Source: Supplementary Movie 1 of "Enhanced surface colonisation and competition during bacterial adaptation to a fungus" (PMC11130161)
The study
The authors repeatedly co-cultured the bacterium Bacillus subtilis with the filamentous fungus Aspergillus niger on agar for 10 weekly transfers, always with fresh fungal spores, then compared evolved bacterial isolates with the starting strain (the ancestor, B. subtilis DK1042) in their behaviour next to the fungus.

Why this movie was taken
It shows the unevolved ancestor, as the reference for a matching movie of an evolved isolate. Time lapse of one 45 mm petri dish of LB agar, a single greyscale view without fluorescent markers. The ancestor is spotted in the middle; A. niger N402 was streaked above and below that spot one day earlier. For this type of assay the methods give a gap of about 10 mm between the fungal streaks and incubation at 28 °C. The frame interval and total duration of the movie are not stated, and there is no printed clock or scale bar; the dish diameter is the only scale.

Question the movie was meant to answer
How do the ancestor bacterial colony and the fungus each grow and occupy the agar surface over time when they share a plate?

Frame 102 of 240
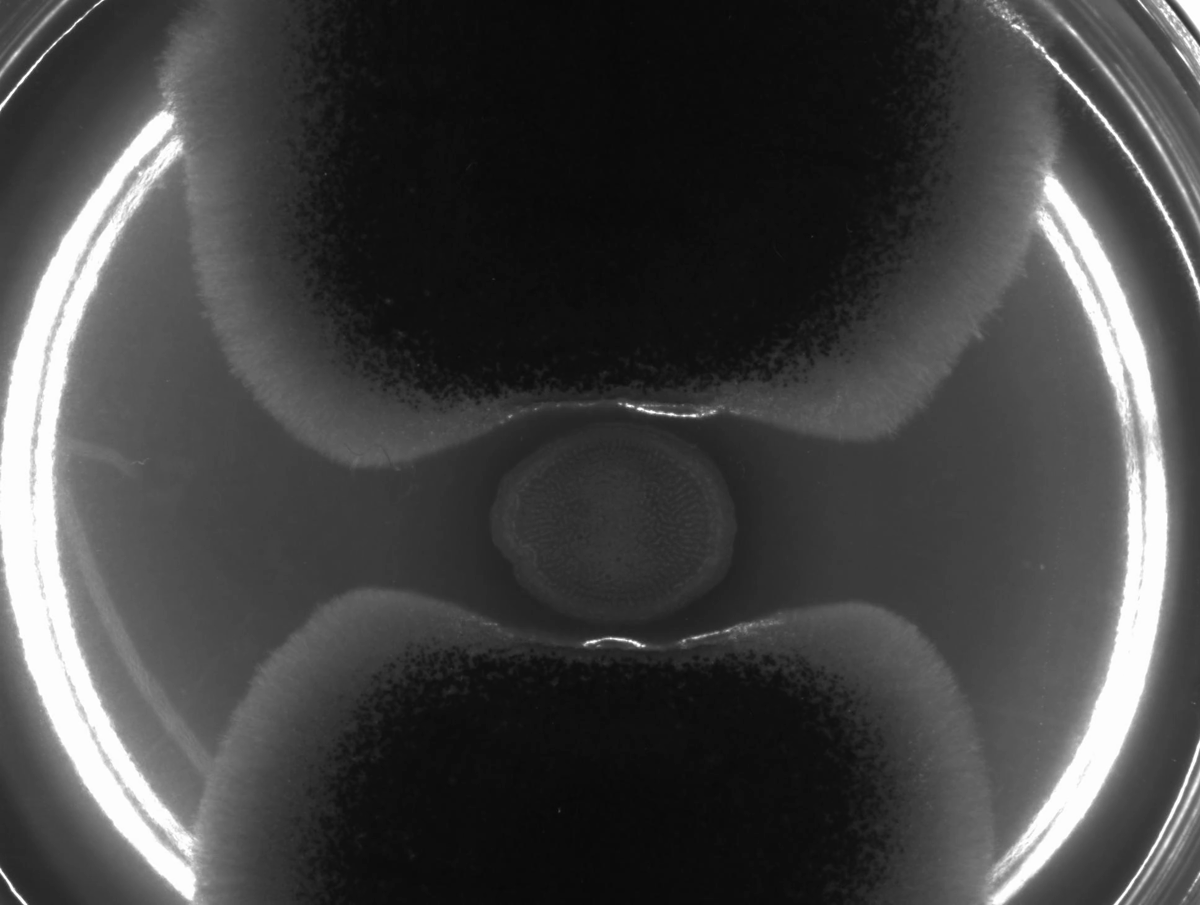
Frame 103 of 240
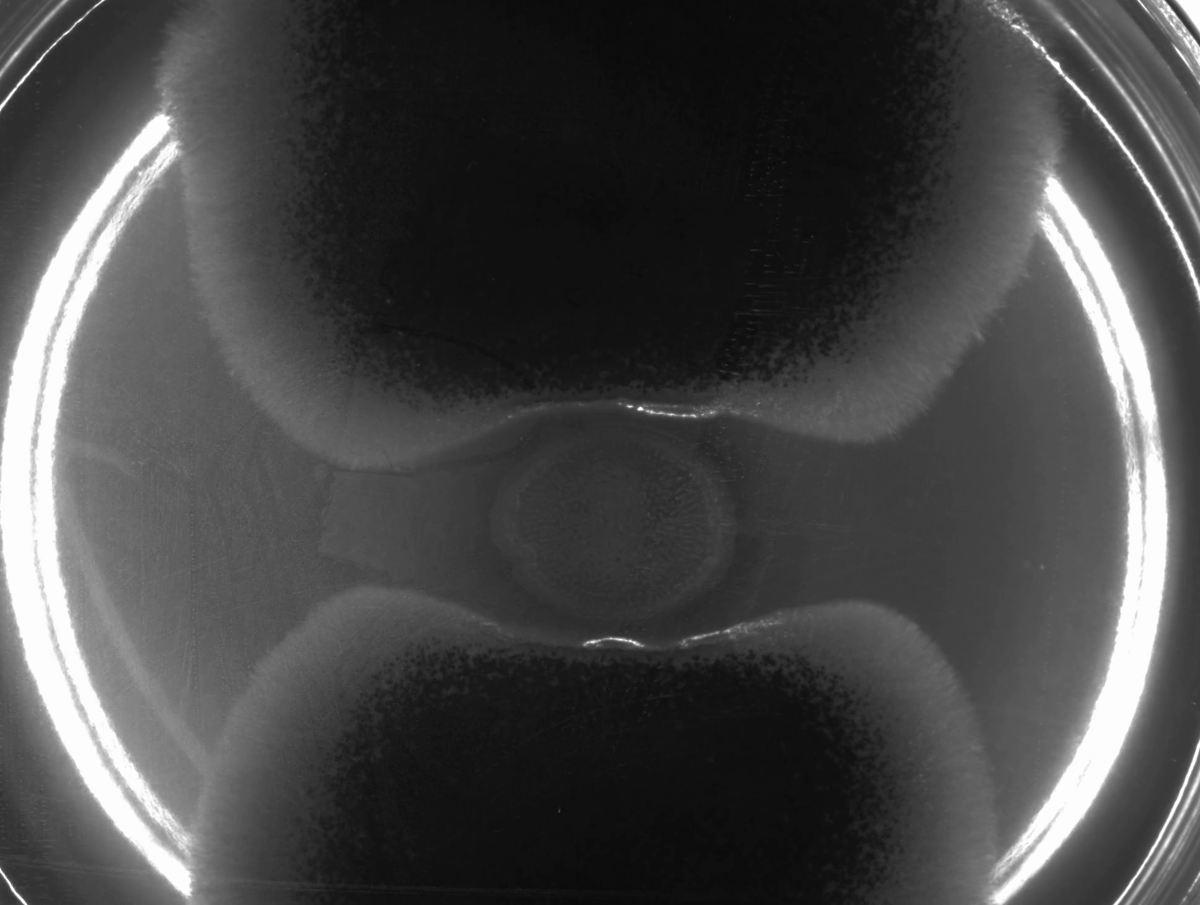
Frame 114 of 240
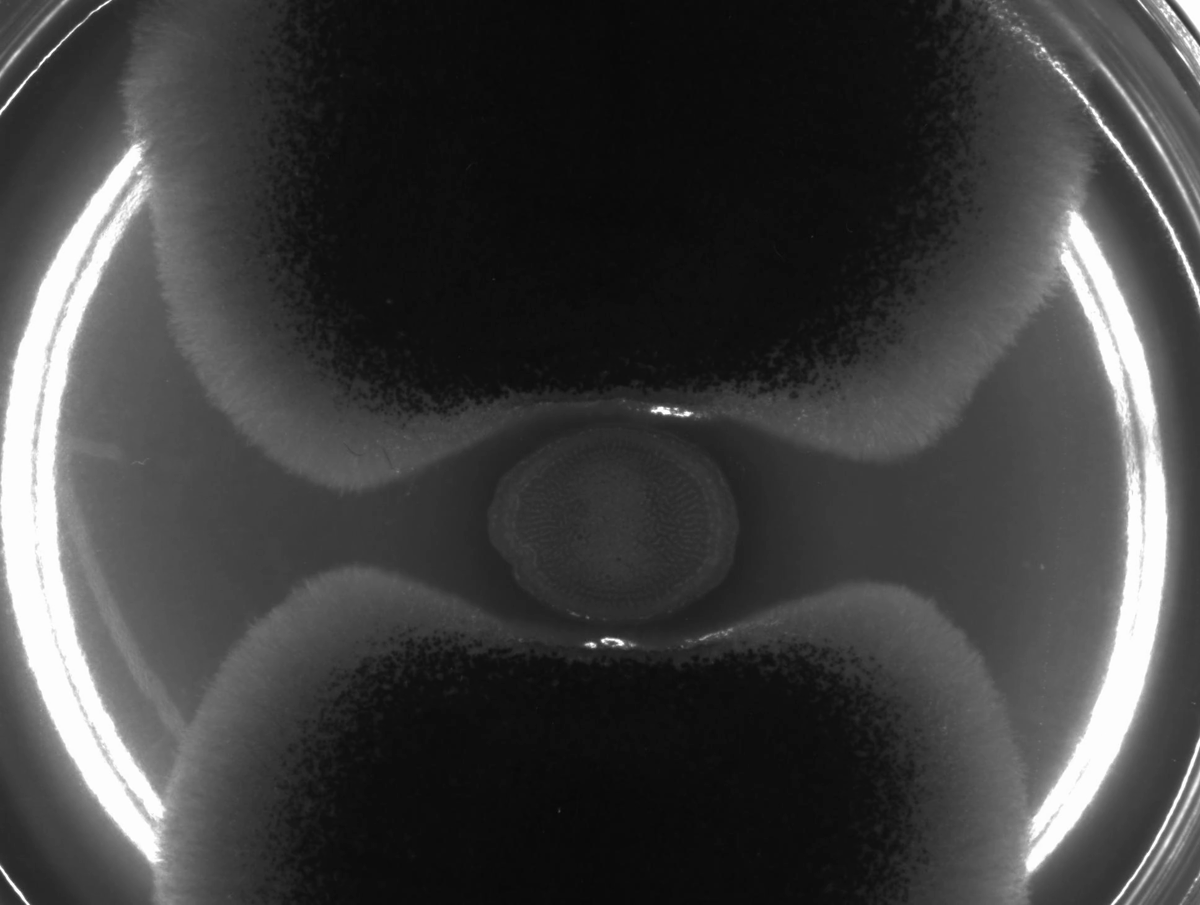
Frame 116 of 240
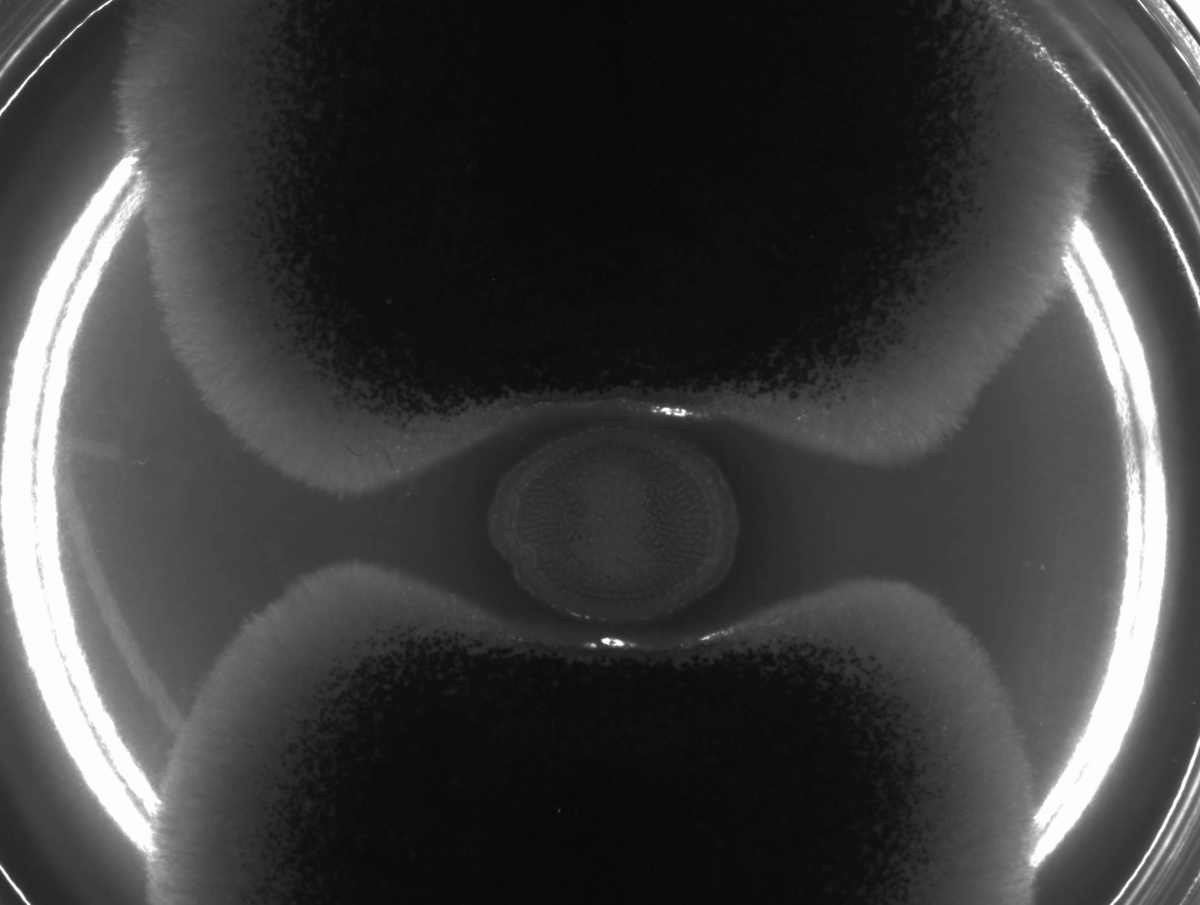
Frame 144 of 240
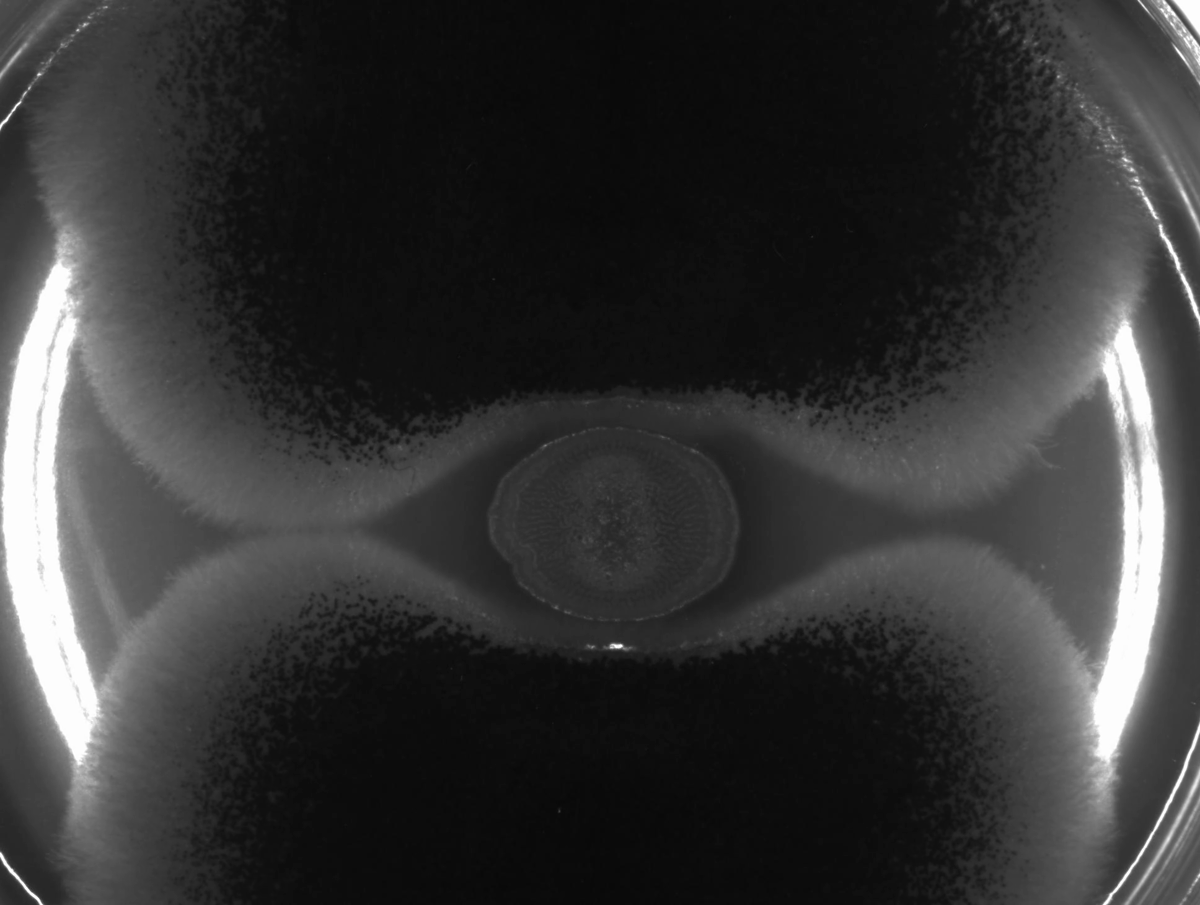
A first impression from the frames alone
A faint pale fringe crosses the strip that dense mycelium never enters and reaches the bacteria. Seen: the dense front stays put, but a thin pale fringe advances from both sides over the last millimetre or so and stops at the colony edge; it stays without conidiophores to frame 240. Inference: sparse or submerged hyphae may escape the restraint in an altered form, or fungal acid may precipitate bacterial products and overrun the cleared zone. If hyphae, the pocket hides direct contact that a plate-scale reading would miss.

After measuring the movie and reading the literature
A faint haze closes the gap to bacteria
On one plate, after the mould's front stalled less than a millimetre from an ordinary Bacillus colony, a very faint spore-free haze crept across the remaining strip from both sides until it touched the bacteria; it may be thin fungal growth, but the movie cannot show what it is made of.

First, what could not be tested: no stain, section, pH dye or fluorescent fungus exists for this strip, and the paper's other movie leaves no open strip, so this is one plate.

When the ancestral Bacillus colony and Aspergillus niger share it, the fungal front facing the bacteria stalls with a bright bead at its edge, leaving about 0.7 mm on each side (scale inferred), while the flanks keep growing. The first reader's observation holds. From about frame 100-105 a faint pale zone moves from the stalled fungus towards the colony. All 24 bins brighten, against 0 of 14 places in unreached agar. In 22 of 24 bins the change arrives in order from fungus to bacteria, although this falls to 19 without normalisation and 14 with the colony rim as reference. It moves about 0.1-0.4 px per frame, against 1.8-2.7 for the flanks, touches the colony by about frame 147 at lower left and stays spore-free to the end.

Its nature is untested. Thin fungal growth is the leading reading, at about even odds: the haze is continuous with flank mycelium, and one spur shows growth entering the pocket. But no filament is resolved, and growth and diffusion fit equally well. A further test went partly against it: the haze comes later where the bead lasts longer (rho about 0.65), and at 5 px follows bead loss in 12 of 21 bins. Wetting or residue from the bead therefore stays open, although in 9 of 21 bins the haze comes first. Acid-driven clouding also stays open; it is known between Penicillium and B. subtilis, though on pH plates the ancestor limits acidification.

In Movie 2 the fungus-side contact line moves only 4-6 px and then levels off, which neither supports nor refutes the finding.

The paper says only 'almost surrounded'. Its end-point pictures show the spore-free pocket and a strip that looks clear next to the ancestor. The authors' protocol already relies on bacteria meeting hyphae, and biofilm on A. niger hyphae is known in liquid. What remains new is the slow closure itself, real but faint. A chitin stain on vertical sections, on several plates, beside pH-indicator agar, would decide.

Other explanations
1. Chemical haze (fungal acid precipitating lipopeptide, or other loss of agar clarity); about 0.23. For: smooth, soft, sqrt-compatible; such precipitation is documented with Penicillium (PMC12516960). Against: the ancestor restricts acidification on pH plates, though in a different layout; no sharp line; continuity with flank mycelium. Not tested here. 
2. Wetting, residue or optical change from the shrinking bead; about 0.2, raised after new tests. For: bead loss and half-rise times correlate (rho 0.64 at 5 px, 0.65 at 9 px, 21 bins; p about 0.001, overstated because neighbouring bins are not independent); in 12 of 21 bins at 5 px and 15 of 21 at 9 px the haze rises only after the bead has gone. Against: in 9 of 21 bins at 5 px it rises first, most clearly at lower x580-620, half-risen at frames 110-112 while the bead lasts to 128-155; it does not dry away. A shared cause, such as fungal regrowth absorbing the bead, would also give the correlation. 
3. Material spreading out from the bacteria; about 0.04. Against: direction is fungus to bacteria in 22 of 24 bins. For: glossy dots appear on the colony rim from about frame 110, but stay there. 
4. Light drift, glare or compression; about 0.03. Against: 0 of 14 control places brighten and the neighbouring bead and fungus dim.

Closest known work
PMC12516960 (passages read): Penicillium hordei acid precipitates B. subtilis lipopeptides as a white line; the fungus overgrows only lipopeptide-deficient bacteria. Same: delayed pale change between a fungus and B. subtilis. Different: other fungus, bright line, chemistry shown. Left as new here: only the slow, diffuse closure of the last strip beside a lipopeptide-producing strain, with unknown composition. 
PMC11130161 (source, opened): end-point pocket shown, closure not described. 
PMC7798453 (opened): B. subtilis biofilm on A. niger hyphae in liquid; contact is known, not closure on agar. 
PMC10970988 (abstract only): iturin A damages A. niger mycelium; general parallel.

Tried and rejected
Linear v sqrt-time fits: inconclusive. High-pass search for hyphae: found coarse flank mycelium and a spur, nothing clear in the central strip. Dust-speck contrast: (521,438) falls 8 to 2-5, unreached (744,468) stays near 7; too few specks. Bead-loss timing: came out partly against my reading, rho about 0.65. Colony rim as reference lowers the in-order count to 14 of 24. Movie 2 line drift of 4-14 px: withdrawn as a line switch. Eight literature searches found no description of this closure; weak evidence of absence.

